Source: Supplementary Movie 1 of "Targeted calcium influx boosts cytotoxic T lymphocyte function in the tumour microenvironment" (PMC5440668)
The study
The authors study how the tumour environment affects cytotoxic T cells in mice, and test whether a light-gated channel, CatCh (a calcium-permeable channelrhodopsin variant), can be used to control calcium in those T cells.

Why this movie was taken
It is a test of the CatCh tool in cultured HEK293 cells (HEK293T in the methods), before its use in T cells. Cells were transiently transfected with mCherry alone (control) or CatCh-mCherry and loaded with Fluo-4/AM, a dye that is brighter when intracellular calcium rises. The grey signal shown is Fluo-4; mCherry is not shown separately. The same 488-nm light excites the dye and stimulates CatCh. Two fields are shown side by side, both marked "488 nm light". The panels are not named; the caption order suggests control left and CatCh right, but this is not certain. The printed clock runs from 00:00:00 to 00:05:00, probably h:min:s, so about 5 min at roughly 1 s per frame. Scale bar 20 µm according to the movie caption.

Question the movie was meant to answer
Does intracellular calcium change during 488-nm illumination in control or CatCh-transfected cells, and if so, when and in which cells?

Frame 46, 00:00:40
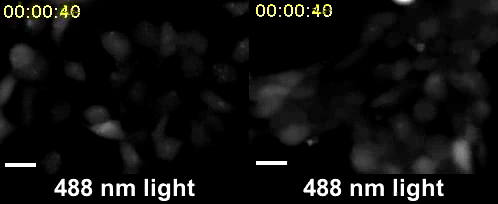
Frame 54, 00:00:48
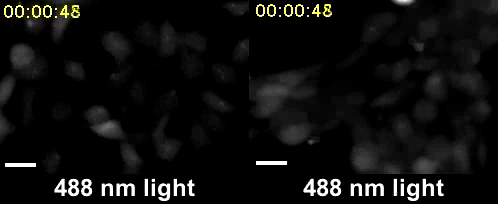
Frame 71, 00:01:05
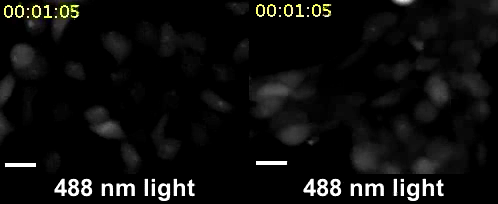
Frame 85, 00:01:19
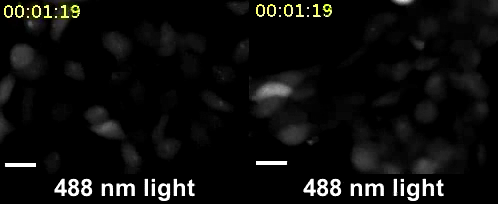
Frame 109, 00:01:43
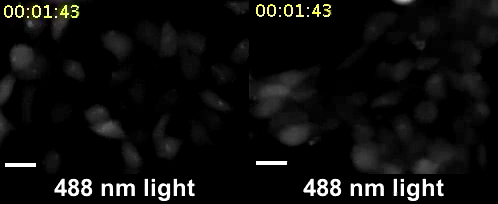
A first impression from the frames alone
Constant light gives asynchronous all-or-part calcium pulses, not a shared sustained rise. Seen: under unchanged 488-nm light, single cells make separate Fluo-4 pulses (about 19 clear ones, roughly 4-12 s wide) and return near rest; no whole-cell pulse appears in the control field. Known: channelrhodopsins open in milliseconds, so influx alone should start together and persist as a plateau while light stays on, apart from desensitisation. Inference: weak CatCh influx may prime IP3-receptor release, making the cell an oscillator whose own refractory period sets timing. If so, the tool delivers light-permitted oscillations and not a calcium level set by light, which matters for T cells, where pulse frequency and plateau may drive different outputs. Spontaneous oscillation in a denser culture remains possible.

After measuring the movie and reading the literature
Steady light, separate calcium pulses in single cells
In one dish of cells given a light-gated calcium channel, 10 of about 36 countable cells showed brief, separately timed calcium pulses under steady blue light, while none of 24 countable cells in the one control dish did; whether the channel or the light caused the pulses was not tested.

Untested first. The movie has no dark period, no mCherry image, no drug and no second field, so the cause of the pulses cannot be settled.

What is seen. The title card names the fields: control left, CatCh right. In the CatCh field, 10 of about 36 countable cells gave 20 clear pulses: the whole cell brightens for a few seconds to about 28 s, then returns near rest while light continues. The first reader's count was right; 4-12 s holds only for sharper pulses. None of 24 control cells pulsed, and the detector found 24 of 24 synthetic pulses there even at +15 grey levels. Smaller control fluctuations of 6-10 levels exist, and one control cell shows a brief spot at its edge.

The contrast with control is weaker than it looks. Seven of the ten active cells are not resting maxima and were counted because they pulsed. Using matched cells alone, it is 3 of 29 against 0 of 24, p=0.24.

Timing. No shared onset appears. Synchrony is not detectable (p=0.31; p=0.49 with small events); the test would catch strong but not weak coupling. Repeats come after 50-149 s in 15 intervals, although one weak bump would give 26-29 s. This suggests, but does not prove, a recovery period.

What it may mean. A light-gated channel held open should give a shared, lasting rise. Separately timed spikes point to an internal trigger; store release is the natural candidate. HEK cells give all-or-nothing release, their modelled oscillations need influx, and CatCh responses in astrocytes come mainly from stores. Yet the CatCh field is denser, and density favours HEK oscillation to ATP. I rate CatCh- or light-promoted store spiking and unrelated spontaneous or paracrine spiking equally, about 40% each.

The paper. It reports prominent signals in CatCh but not control cells; Fig. 3a plots a mean that peaks threefold near 100 s and then falls. In the movie the active-cell mean is near its minimum at 100-110 s and the all-cell mean is flat, so the plot probably uses other fields or selected cells. The text passages and supplements examined do not describe pulses.

Novelty. Nearest is the astrocyte CatCh study; in U2OS cells CatCh oscillations follow light pulses. What is left is self-timed pulses under steady light, in one field. Deciding test: a red calcium sensor, light off then on, matched to CatCh-mCherry, with and without thapsigargin.

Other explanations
1. Spontaneous or paracrine (ATP) HEK spiking in the denser field, unrelated to CatCh or light: about 40%, equal to the best guess. For: right field is denser (signal mask 16,029 vs 9,559 px); density shifts HEK293 toward oscillation (PMC4580325); matched-cell comparison p=0.24. Against: that paper used added ATP; 0 of 24 control cells pulse.

2. Light or phototoxic stress without CatCh: about 7%. Against: control, labelled with the same light, is silent; equal dose and focus cannot be checked.

3. Plain CatCh influx cut off by desensitisation or pumps: about 8%. Against: steady light should give a shared onset and not separately timed repeats.

4. Display, compression, motion or focus artefact: about 3%. Against: whole-cell footprint, smooth multi-frame rise and fall, not locked to 15-frame keyframes.

5. Other, about 2%.

Neighbour coupling B1/B2: order reverses, p=0.08; not established, and weak coupling is below the power of the test.

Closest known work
Nearest: PMC4169180 (opened): CatCh in astrocytes, light-evoked calcium mostly from thapsigargin-sensitive stores plus autocrine ATP. Same channel and proposed source; differs in cell type, flashing light, averaged response.

PMC10323238 (opened): CatCh in U2OS, only CatCh cells respond and oscillations follow pulsed light. Same channel; timing there is set by light.

PMC11011116 (opened): all-or-nothing IP3R/CICR in HEK-293 to agonist; no CatCh.

PMC12341962 (opened): HEK293 oscillations, role of influx and PLC; no optogenetics.

PMC4580325 (opened): density promotes HEK293 oscillation to ATP; no light.

PMC9772239 (opened): CapChR2 influx, ryanodine-sensitive release in neurons.

PMC5979753 (opened): 2-APB reduces ChR2-evoked vessel contraction. PMC5074463, PMC12504666, PMC6176052 opened: no such self-timed pulses in the passages returned. PMC11057470: abstract only.

Left as new: self-timed single-cell pulses in a CatCh HEK field under steady light, in one field, cause untested.

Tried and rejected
Earlier claim of 'about a third of cells' and 10/29: withdrawn, only 3 of 10 active cells match the 29 resting maxima. Earlier Fisher totals were guesses; replaced by a check. 'Never sooner than 60 s': narrowed to 50 s when small events are included, with one weak bump giving shorter gaps. 'Independent': narrowed to no detectable synchrony, since weak coupling is not excluded. Field-wide onset response: not seen. Keyframe or flicker origin: rejected. Loose ROI peak-finding for the control: not used, 13 small peaks without injection. Matching Fig. 3a to the movie mean: failed.

